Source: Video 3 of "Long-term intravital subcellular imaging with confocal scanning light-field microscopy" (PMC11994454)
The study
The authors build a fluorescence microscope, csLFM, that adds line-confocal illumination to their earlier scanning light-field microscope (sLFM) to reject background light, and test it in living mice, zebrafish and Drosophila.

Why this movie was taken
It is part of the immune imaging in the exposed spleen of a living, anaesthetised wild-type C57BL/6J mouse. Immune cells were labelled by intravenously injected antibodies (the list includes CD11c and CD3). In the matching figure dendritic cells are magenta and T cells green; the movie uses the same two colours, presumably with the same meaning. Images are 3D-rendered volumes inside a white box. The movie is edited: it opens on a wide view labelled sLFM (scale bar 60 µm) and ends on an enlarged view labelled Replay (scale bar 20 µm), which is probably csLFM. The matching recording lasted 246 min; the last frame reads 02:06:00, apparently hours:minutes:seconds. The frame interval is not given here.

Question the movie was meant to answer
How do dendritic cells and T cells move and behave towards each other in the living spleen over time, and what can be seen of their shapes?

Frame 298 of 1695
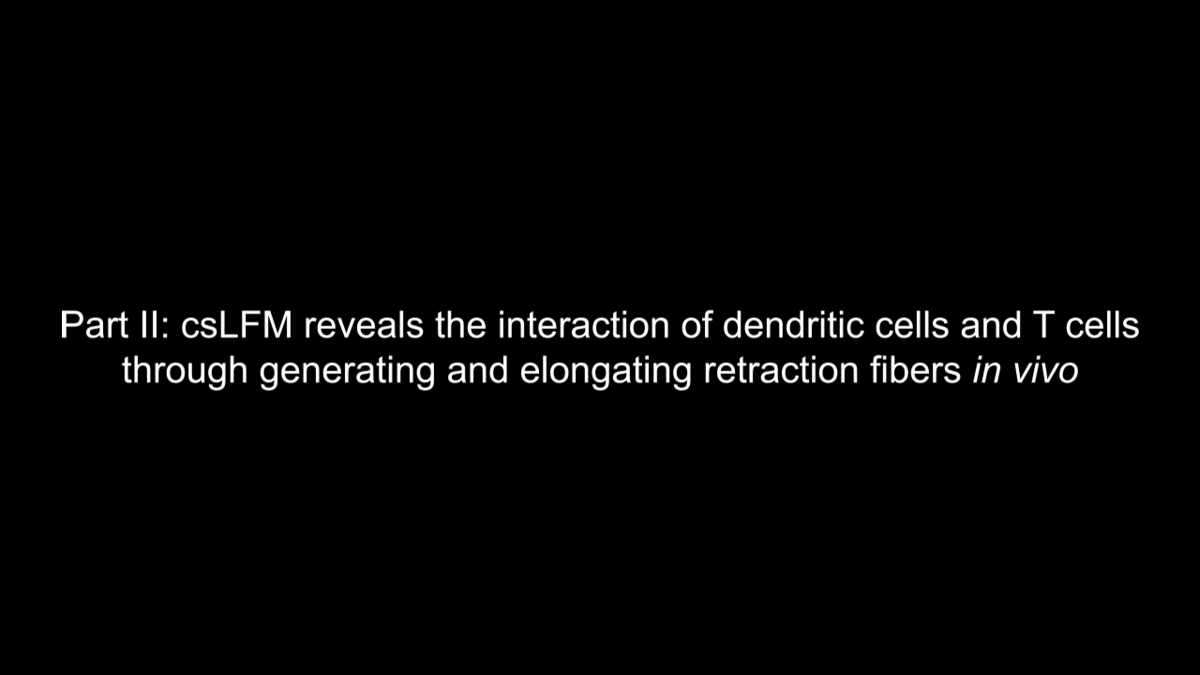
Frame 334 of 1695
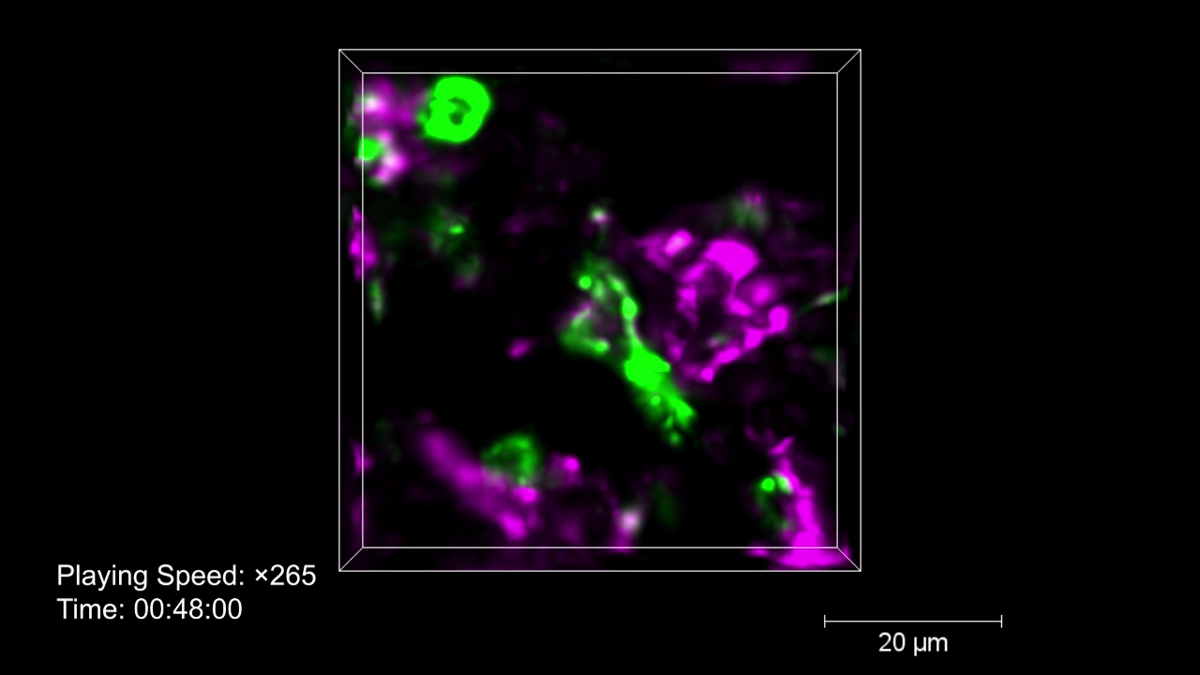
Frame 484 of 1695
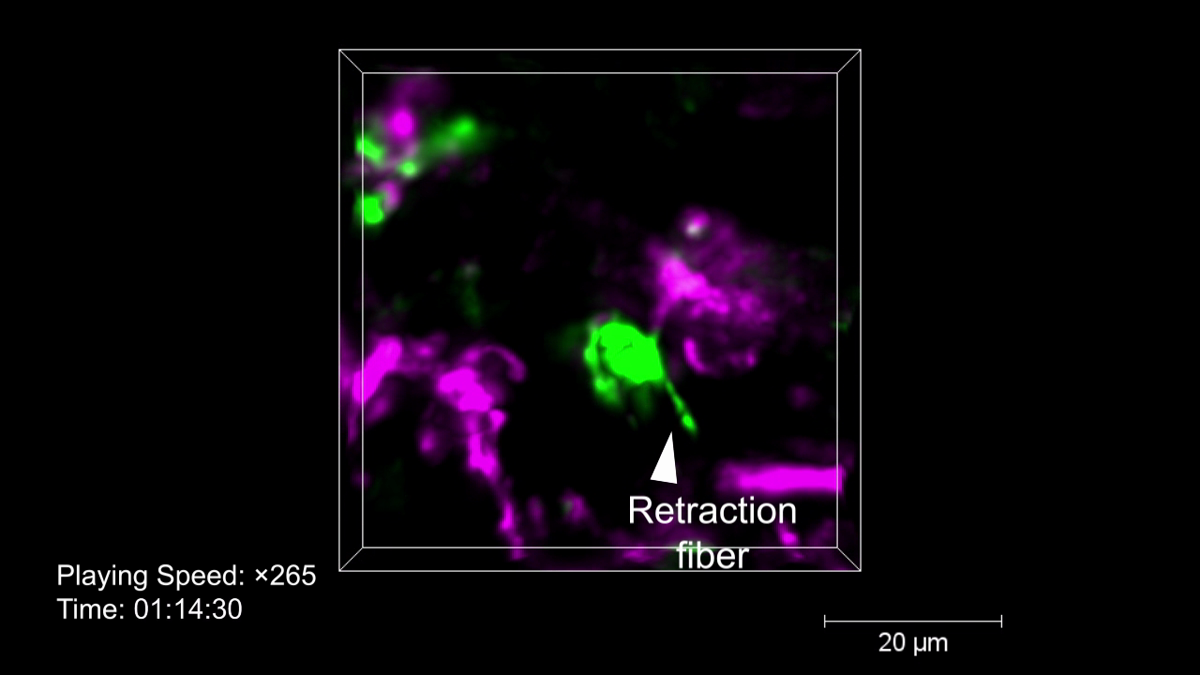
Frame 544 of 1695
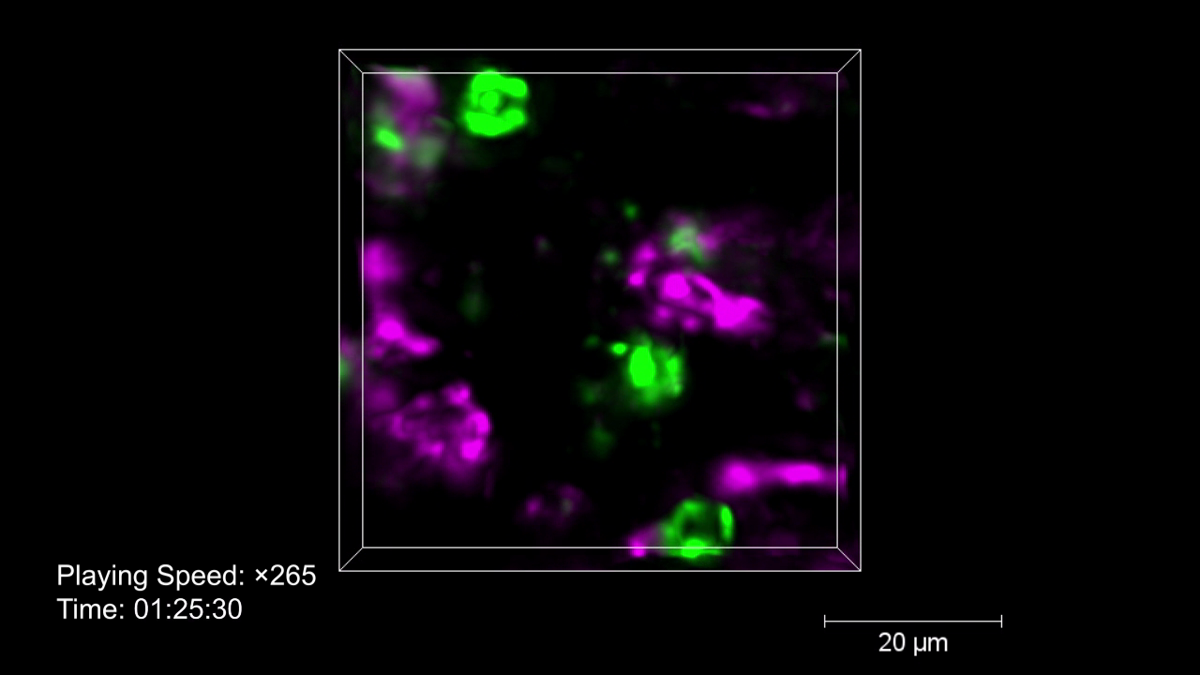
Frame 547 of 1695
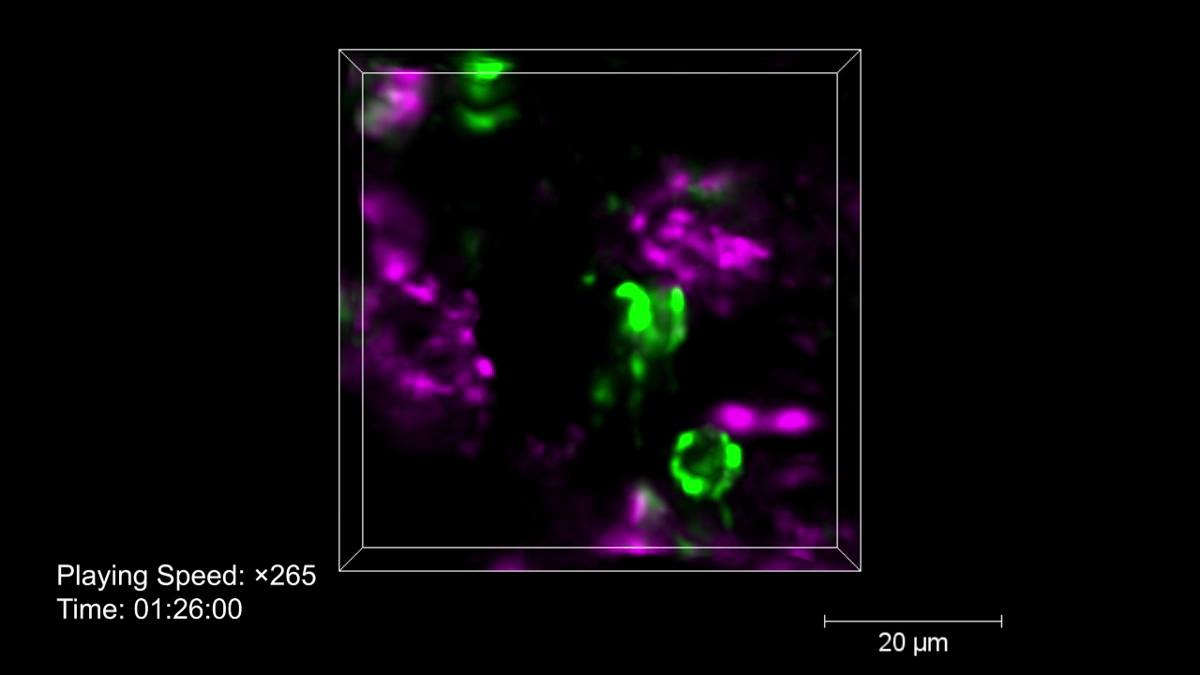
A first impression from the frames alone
The anchored T-cell thread works like a leash: the body leaves and returns while the tip stays put. Seen: the beaded thread's tip stays within about 3 µm of one place for roughly 20 min while the dense T-cell body moves about 10-14 µm away, returns by about 60 min, leaves again and is back by about 66 min. After the body has spread over the thread, the strand reappears to the same tip position. Established: retraction fibres form when membrane withdraws from points that stay adherent, and are usually described as left behind by a departing cell. Inference: the fibre may act as an elastic tether or a track that brings the T cell back to one site, so the adhesion would outlast each shape change. Elastic recoil, regrowth along the fibre and confinement by surrounding tissue would look alike here.

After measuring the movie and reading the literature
T cell twice returns to its anchored thread
In a living mouse spleen, one T cell held the tip of a thin thread within about 2 µm of one spot for roughly 20 minutes while its body left and came back twice, and in both returns a broad sheet of membrane spread beside the thread; whether the thread caused the returns was not tested.

The tests that would decide whether the thread acts on the cell (cutting it, reporters of actin and integrin, many cells in 3D) cannot be run on this movie. What follows is one T cell with two large return trips.

The observation holds. The thread's tip stays within 2.2 µm of its median position in 33 frames from about 52 to 72 min. Estimated field drift is 1 µm or less, though one bright bar moved 5 µm and no independent landmark exists. The dense core reaches 22.1 µm from the tip site at 56.0 min and comes back to 11.1 µm, then reaches 17.1 µm at 63.9 min and comes back to 8.7 µm. The tip is hidden at 65.5 to 67 min and seen again at the same site.

The leash is not shown. In 2 of 2 returns the cell broadens beside the thread: 5 µm from the tip its span goes from 0.7 to 10.6 µm and from 1.4 to about 8 to 9 µm. Peak speed back, 4.9 µm/min, is near the outward 4.0. A crawling cell that reverses while keeping one attachment fits this better than elastic recoil (inference).

Several measurements limit that reading. The dim veil is usually on the advancing side (25 of 38 to 38 of 41 moving frames), but zero-lag correlation falls from about 0.9 to 0.41 to 0.63 in the three strictest settings. It does not reliably lead: at 59.1 min it follows the core in nine of nine settings. So active protrusion driving the return is inferred, not shown. Two small swings (1.7 and 2.7 µm) occur after this thread is lost, and the tracked core remains 6 to 16.5 µm from the old site. Confinement or attraction to the dendritic cell could therefore suffice. Overlap of two T cells is not excluded.

The two other movies opened, of NK cells and neutrophils, show breaking fibres and no return in sampled frames, but are not matched. A later episode here is confused by a second T cell.

The paper shows this cell in Fig. 3i and describes 'talking and dancing'; Fig. 2d shows the cell types as stills only. I found no measurement of a fixed tip or of returns. The nearest paper opened, PMC7614879, reports fibres as shape memory guiding respreading after division in culture. What remains new is a single in vivo T-cell example, with its mechanism open.

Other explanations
The first four can overlap with the best explanation.

Confinement, or attraction to the dendritic cell, with no role for the thread: about 40% as the cause of the returns. For: the tracked core stays about 6 to 16.5 µm from the old tip site to the end, with two small swings without the thread. Against: the later swings are smaller (1.7 and 2.7 against 13.4 and 6.1 µm), and tracker identity is uncertain once a second T cell comes close (from about 84 min, overlapping from about 108 min).

Thread as a track or adhesion memory for the returning edge: about 15%. For: sheet reaches the tip's level and the strand is seen again at the same site. Against: no thread-free direction was sampled.

Elastic leash: about 10%. For: motion along the thread axis with return. Against: wide sheet in 2 of 2 returns and slow returns. Force was not measured.

Two T cells in projection: about 10%. For: projected area changes about two-fold. Against: dim and dense parts stay joined.

Blood flow dragging an attached cell: about 5%. Flow-driven T-cell movement in spleen is known (PMC7237890); here motion takes minutes. Flow was not imaged.

Drift, splice or replay: under 5%. Drift at most 1 µm by the field estimate; the replay was not counted.

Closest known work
Nearest opened: PMC7614879 (passages). Retraction fibres act as a physical memory of cell shape and daughter cells respread along them after mitosis. Same: attached fibres mark where the cell edge returns. Different: cultured dividing cells. What is left as new is one example, in a non-dividing T cell in living spleen, of two returns to one persistent thread tip.

PMC11994454 (source, opened): same cell and threads shown; fixed tip and returns not analysed.

PMC7237890 (opened at passages): T cells in living spleen latch onto perivascular stroma; no anchored thread with return in the passages read.

PMC11473597 (opened at passages): fibres and migrasomes left behind by departing cells; no return in the passages read.

Abstracts only: PMC4928115 and PMC8230032 (neutrophil tethers under flow); PMC2808253 (T-cell polarity).

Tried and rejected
Withdrawn: the claim that the veil swaps sides before the core turns; the six-reversal, nine-setting test does not support it.
Weak: circular-shift comparison (maximum r 0.39 to 0.53), since the record holds only about three cycles.
Rejected: automatic tip extreme, automatic scale bar, saturated kymograph, moving bar as landmark, lateral span close to the tip (1 µm), which picks up neighbouring debris.
A check gave no output and a check an error; rerun as checks. Ten searches found no paper on a T cell returning to its own anchored fibre; only openly licensed papers were searched.

